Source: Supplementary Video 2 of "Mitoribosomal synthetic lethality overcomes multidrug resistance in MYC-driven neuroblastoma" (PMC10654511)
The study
The authors test drugs that act on mitochondria in human neuroblastoma cell lines and in other cells. One of them is doxycycline (DOXY), an antibiotic that blocks protein synthesis by mitochondrial ribosomes.

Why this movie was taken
It is the live-imaging comparison of cancer and normal cells over a range of DOXY doses. Rows, top to bottom: CHLA-15 (MYC-amplified neuroblastoma, taken at diagnosis before therapy), CHLA-20 (from the same patient at relapse after therapy, drug-resistant) and NDF-3 (nonmalignant neonatal dermal fibroblasts). Columns, left to right: 0 µM (vehicle control), 17.8, 33.3 and 56.2 µM DOXY. Drug was added the day after seeding; fibroblasts were seeded at lower density (2000 versus 5000 cells per well). Phase contrast, 10× objective, Incucyte; no fluorescent marker. One image every 4 h for 72 h; hours after treatment are printed at the top. Scale bar 400 µm.

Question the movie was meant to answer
How do cell number, shape and coverage change over 72 h at each dose, and do the three cell types differ?

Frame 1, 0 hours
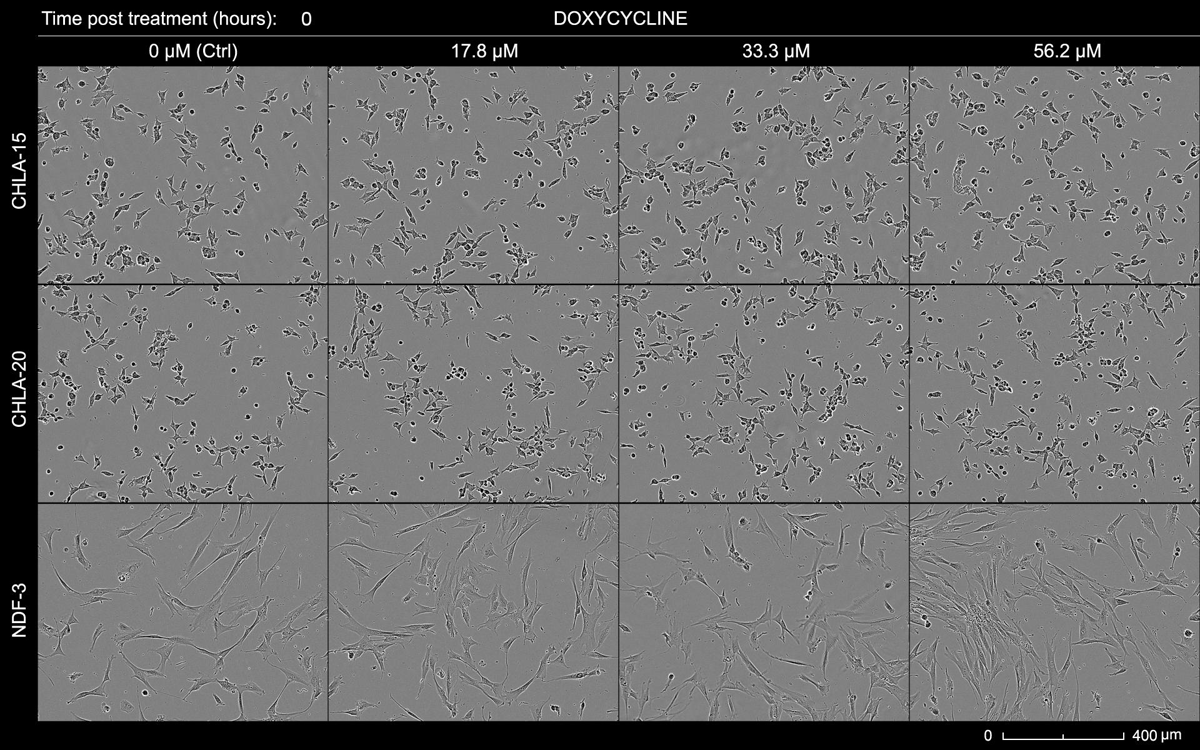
The three cell populations have attached and spread after a day in culture, and doxycycline has only just been added, so differences between wells now reflect seeding rather than drug. CHLA-15 and CHLA-20, derived from neural crest-lineage tumour cells of one patient, look alike: small, angular or spindle-shaped cells with short pointed processes, alone or in loose clusters, with much bare substrate left to grow into. Some are round and phase-bright, which could mean mitosis, weak attachment or death; one frame cannot separate these. The NDF-3 fibroblasts are far larger, long and thin, pulled out by strong adhesion and actin cables. They are unevenly distributed: the 56.2 µM field already holds a dense, aligned sheet while the control is sparse, so each fibroblast well must be judged against its own start.

Mitochondrial ribosomes make 13 proteins, all core subunits of the respiratory chain and ATP synthase. Doxycycline blocks that synthesis but leaves existing complexes in place, so respiration should fail gradually, as they turn over or are diluted by division. Fast-dividing tumour cells would then probably suffer sooner than slower fibroblasts, and the movie also asks whether the relapse line's drug resistance extends to this target.

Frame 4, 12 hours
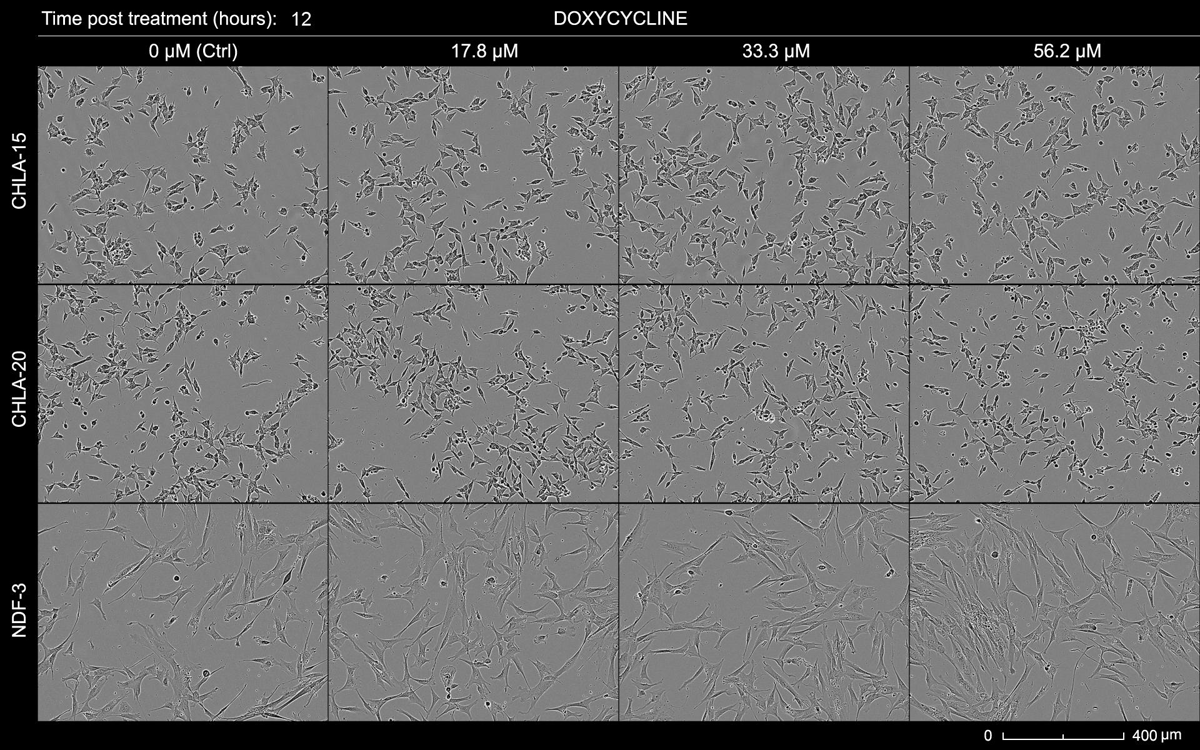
Neuroblastoma cells of both lines flatten and extend processes at every dose, so through 12 h doxycycline has not stopped them from adhering or remodelling actin. Most of this happens in the first 4 h: many cells that were round and phase-bright become angular or spindle-shaped, in the control as well. The earlier ambiguity is therefore largely settled: most of those round cells were weakly spread, probably still settling or disturbed by handling when drug was added, rather than dying.

After that, change is slower. CHLA-20 in control and 17.8 µM gathers into denser, touching groups, through migration and probably some division. At 56.2 µM its cells look slightly smaller and more separate by 12 h, and a few small grape-like groups of rounded cells lie among the spindles, a possible first dose effect but too slight to be sure of. Fibroblasts cover more substrate at every dose, by similar amounts up to 33.3 µM and by less at 56.2 µM, where the denser aligned sheet left less room. The lack of widespread death fits a delayed mechanism: respiratory complexes made before treatment, plus glycolysis, could still supply ATP.

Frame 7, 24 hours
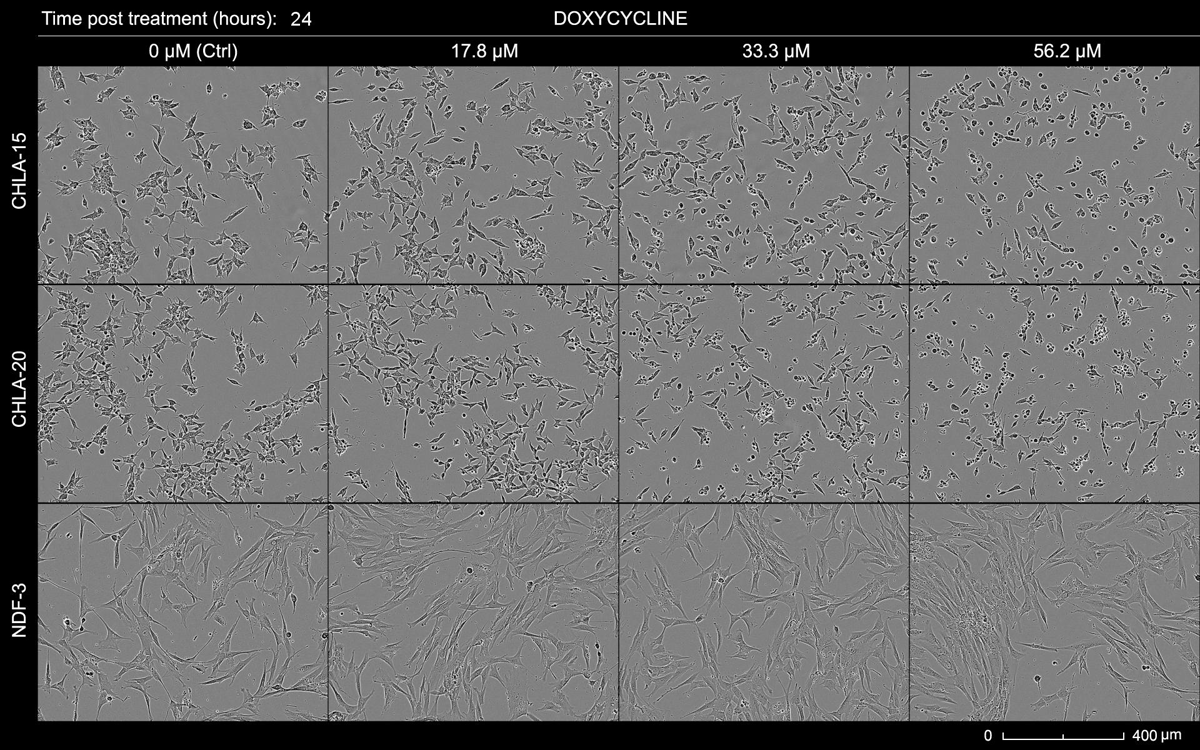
Neuroblastoma cells of both lines now lose their spread shape in a dose-dependent way. At 56.2 µM they retract their processes progressively from about 16 to 20 h, and by 24 h many are small, compact and rounded. At 33.3 µM the change is milder and mixed, while at 17.8 µM cells stay angular and clustered like the control. This supports the tentative 12 h dose effect in CHLA-20. CHLA-15 is affected at least as much, so the relapse line shows no obvious protection.

Most affected cells remain in place, so this is shrinkage and weakening adhesion more than loss; some are probably dying, but phase contrast cannot prove apoptosis. Mitotic arrest would usually give large round cells. The delay fits gradual depletion of respiratory subunits and stress signalling, although doxycycline's metal chelation could contribute.

Fibroblasts stay long and spread at every dose, with the 56.2 µM sheet still aligned. They therefore tolerate the same exposure so far, perhaps through slower division, though their seeding density also differs.

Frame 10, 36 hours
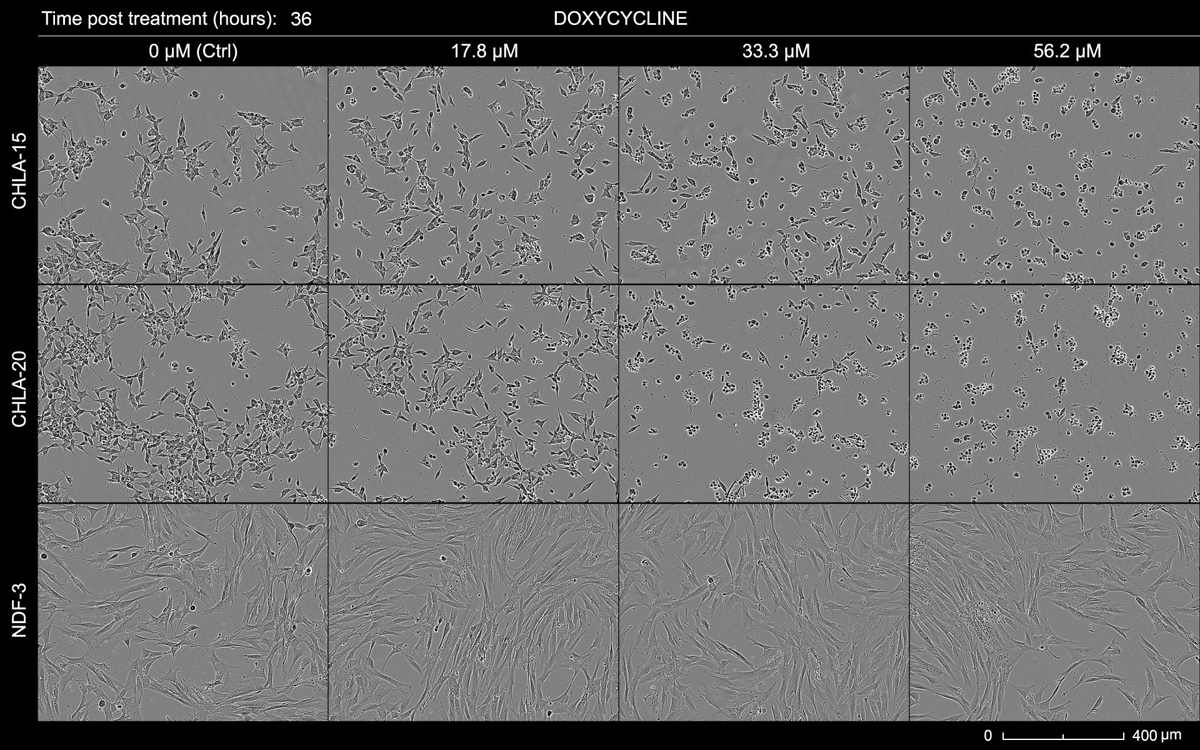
Neuroblastoma cells at the higher doses go from shrinking to collapse, and the two lines now separate at both doses. At 56.2 µM almost all CHLA-20 cells are rounded by 36 h, singly or in grape-like clumps; CHLA-15 is mostly rounded too, but some spindle and oval cells still hold on. At 33.3 µM CHLA-20 still has many spindle cells at 28 h but is mostly rounded by 36 h, whereas CHLA-15 keeps a mixture of spread and round cells. The relapse line therefore loses its shape sooner, revising the 24 h impression that CHLA-15 was affected at least as much.

Fine threads left on the substrate, clearest around CHLA-20, are probably remnants of retracted processes. The clumps could be cells holding together as substrate adhesion fails, or blebbing, fragmenting cells; the lack of re-spreading favours death.

Control CHLA-20 cells fill more substrate, probably by division as well as migration, while at 17.8 µM they stay spread but expand little, suggesting slowed growth. Fibroblasts extend and align at every dose, and at 56.2 µM they close some of their gaps between 28 and 32 h, so they tolerate doses that are collapsing the tumour cells.

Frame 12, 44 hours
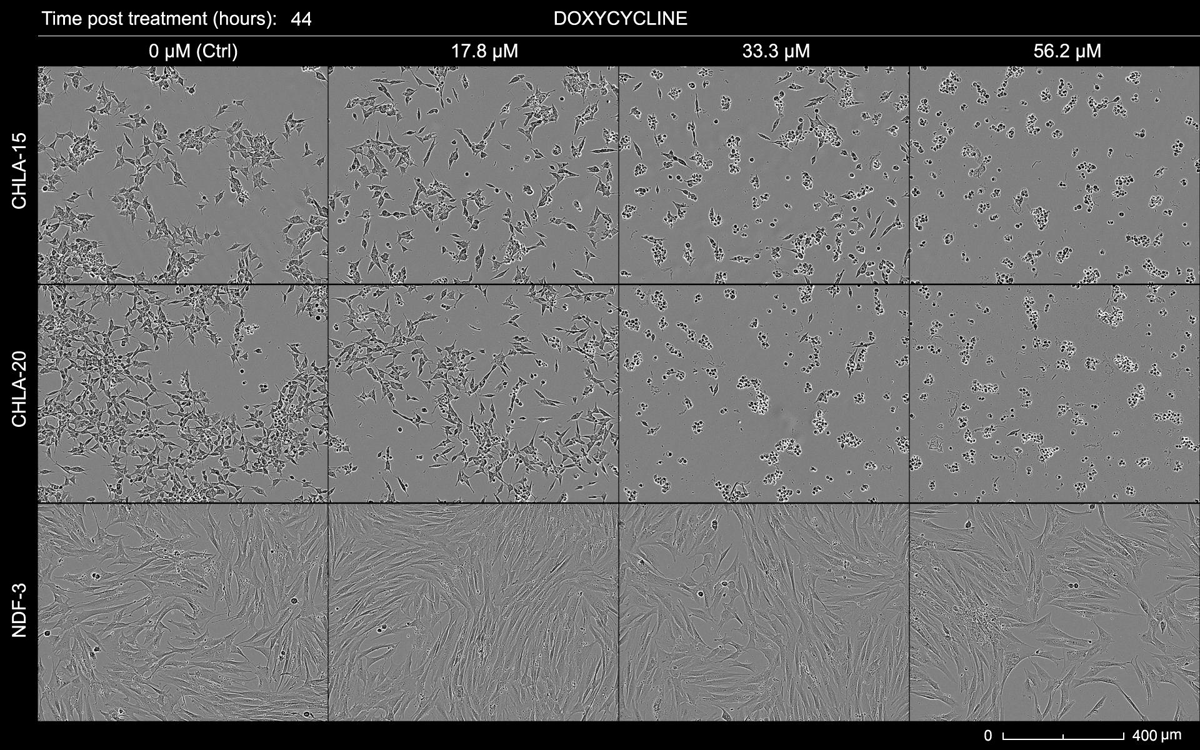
CHLA-20 cells at 33.3 µM complete their collapse: the spindle cells left at 36 h are mostly gone by 44 h, and touching groups draw into compact clumps. The larger clumps are therefore probably several cells pulled together as substrate grip fails, while the small lobed ones could still be single blebbing cells. CHLA-15 at this dose follows more slowly, with more rounding but some spread cells remaining. At 56.2 µM CHLA-15 rounds up most of its last spindles and catches up with CHLA-20; neither line re-spreads, which makes recovery unlikely, although most cells remain attached.

At 17.8 µM neuroblastoma cells remain spread, but CHLA-20 gains no ground while its control keeps filling space, consistent with growth slowing before death. CHLA-15 cannot yet be read this way, because its control has mainly gathered into clusters without covering more substrate since about 12 h.

Fibroblasts in the control close most of their gaps and approach confluence at 17.8 and 33.3 µM. At 56.2 µM they stay elongated, but the gap closure seen up to 36 h goes no further and open areas persist despite the dense start: the cells survive, but their expansion is probably restrained.

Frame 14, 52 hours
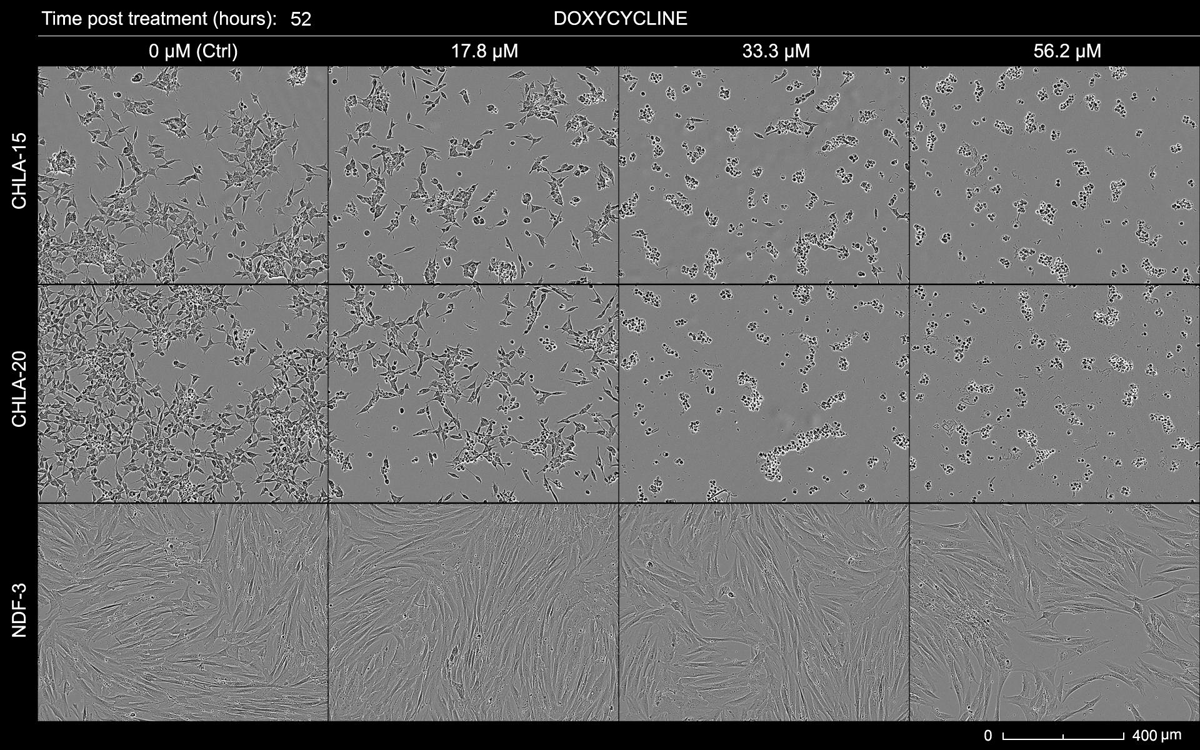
At 33.3 µM, CHLA-15 now largely catches up with CHLA-20: most of the spread cells left at 44 h round up and join clumps, leaving few spindles. The diagnosis line's advantage at this dose was therefore mainly a delay, not lasting resistance.

In CHLA-20 at 33.3 µM, separate clumps join into one long chain by 48 h and then hardly change. Rounded cells without processes are unlikely to crawl, so the clumps have probably lost their grip and drifted together, held by remaining cell-cell adhesion or sticky dying cells. At 56.2 µM both lines stay collapsed.

Control CHLA-15 finally begins to spread over new substrate, about a tenth of the field in 8 h, so its cells were not arrested during the earlier clustering. At 17.8 µM both lines instead lose a little ground, more cells round up, and CHLA-20 looks patchier while its control keeps filling in. The lowest dose may thus be starting to damage cells beyond slowing growth, though most remain spread.

Fibroblasts become nearly confluent up to 17.8 µM and close to it at 33.3 µM. At 56.2 µM they stay elongated, but a large gap persists and seems wider, so partial retraction or cell loss is possible.

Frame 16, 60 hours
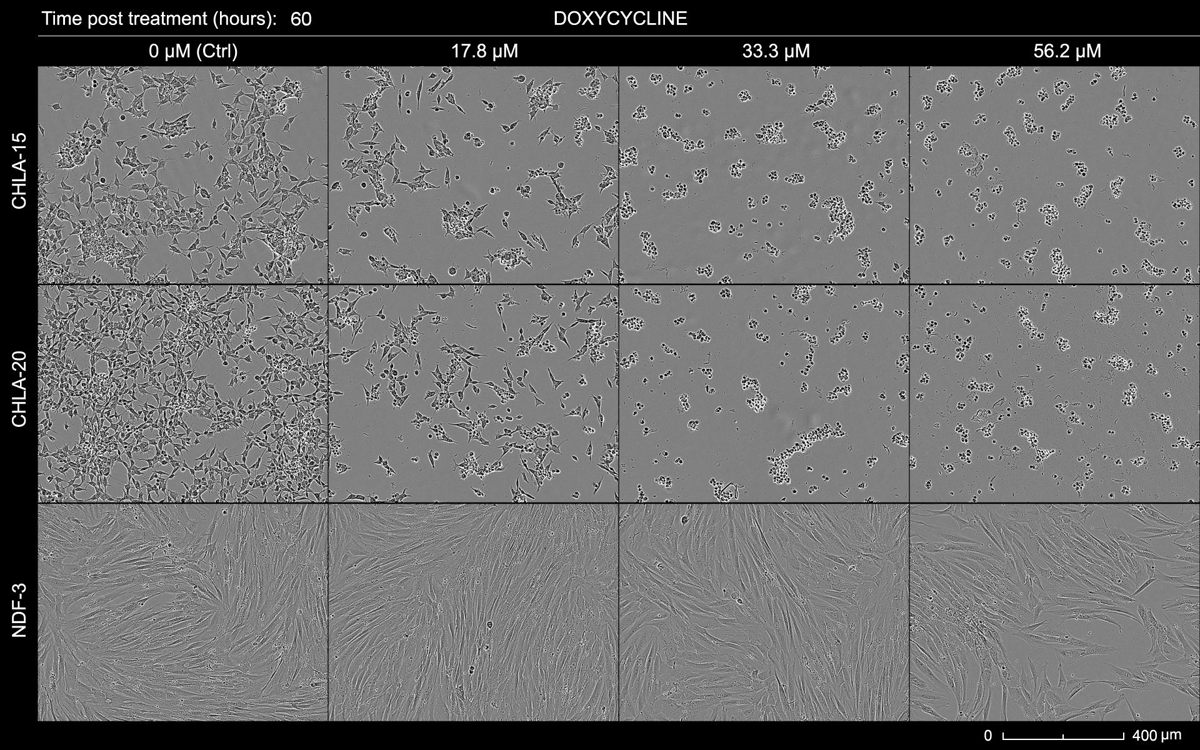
The dose effect now shows most clearly as a difference in population growth. Control CHLA-20 cells spread into their largest remaining gap while staying dense elsewhere, so division must be adding cells, since migration alone would thin the areas they left. Control CHLA-15 also gains ground and thickens its clusters.

At 17.8 µM neither line expands in this way. CHLA-15 cells draw into compact mounds and bare substrate opens between them, while CHLA-20 becomes patchier, with more small rounded cells among the spindles. Many cells still hold processes, so this looks like growth arrest with weakening adhesion and some loss, probably as respiratory capacity runs down more slowly than at higher doses.

At 33.3 µM CHLA-15 loses most of its last spindles. The other collapsed wells barely change, which fits an irreversible endpoint.

Fibroblasts form nearly continuous aligned sheets up to 33.3 µM. At 56.2 µM they stay elongated and the gap persists without clearly widening, which favours restrained expansion over the ongoing cell loss I raised at 52 h.

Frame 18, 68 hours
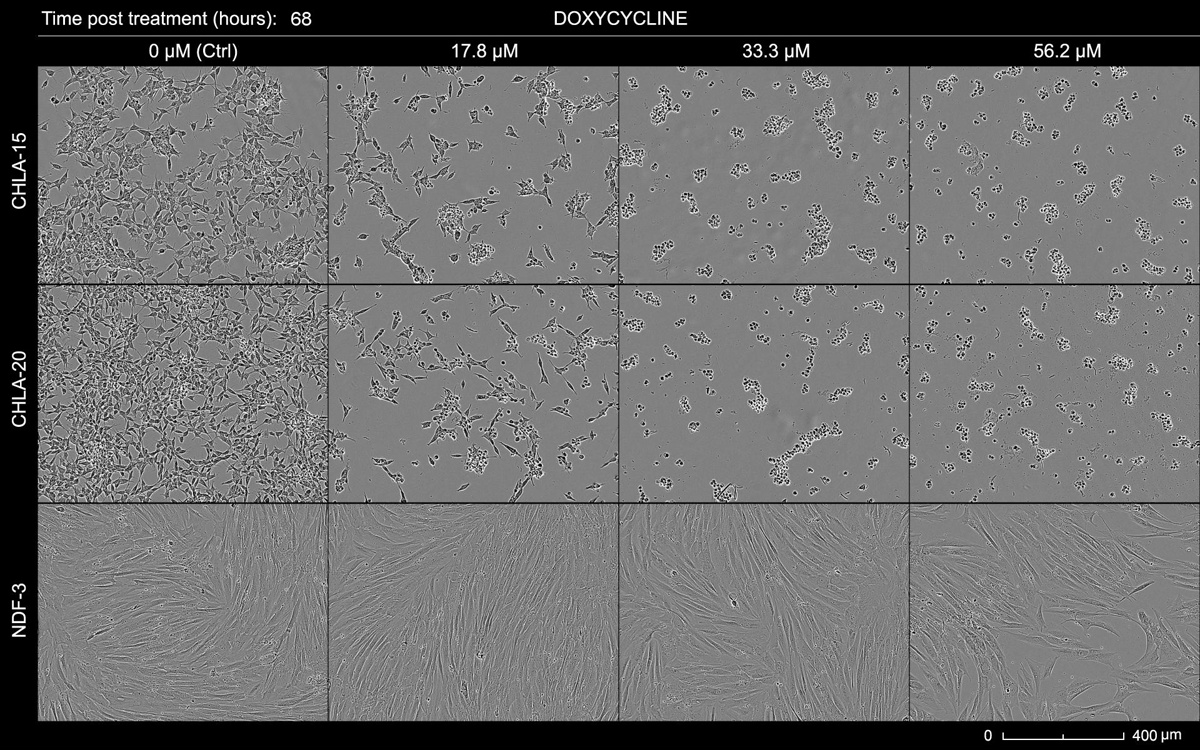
At 17.8 µM, neuroblastoma cells of both lines are still alive and motile but are not building up the population. They rearrange within hours: CHLA-15 cells join into cords linking their mounds, and CHLA-20 cells gather into denser groups, while bare substrate persists around them. Moving a cell body and re-extending processes needs working actin and ATP, so this dose looks more like growth arrest with some loss than the collapse seen at higher doses. Cell-cell attraction may contribute to the mounds, so the weakening adhesion I proposed at 60 h need not be the whole cause.

In the control, CHLA-15 mounds loosen as cells spread into open areas, and CHLA-20 nears confluence, leaving only small gaps. The rounded clumps at 33.3 and 56.2 µM show no re-spreading.

Fibroblasts keep continuous sheets up to 33.3 µM. At 56.2 µM elongated cells reach across the gap, as they already did at 60 h, and shift position within it, yet the bare area does not shrink. They can still move and elongate, so what is missing is probably added cells.

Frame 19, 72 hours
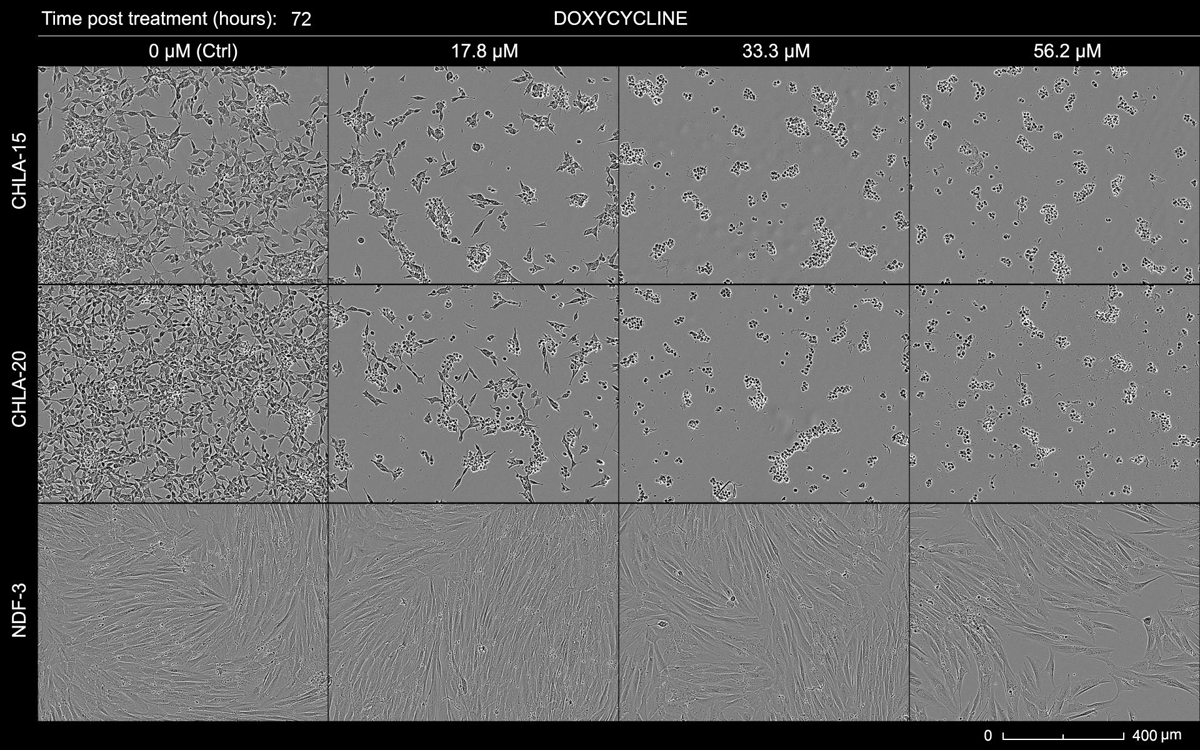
Neuroblastoma cells at 17.8 µM keep drawing together without refilling the substrate: CHLA-20 groups link into a branching cord, while CHLA-15 mounds tighten and more cells at their edges look rounded. Control CHLA-15 does the opposite with its space: its cells thicken their mounds and also fill the ground between them, reaching roughly nine tenths cover. Mounding is therefore normal behaviour for this line; the drug's mark is the missing population growth and extra rounding. Control CHLA-20 is essentially confluent and still packing in more cells, with only small gaps left.

At 33.3 and 56.2 µM the rounded clumps barely change and no cells re-spread, so collapse is lasting through 72 h and probably mostly death. Relapse cells end no better protected than diagnosis cells.

Fibroblasts keep aligned sheets up to 33.3 µM and stay elongated around a persisting gap at 56.2 µM: restrained, but surviving. Slower division or less reliance on new respiratory subunits could explain this, but the movie measures neither respiration nor mitochondrial translation.

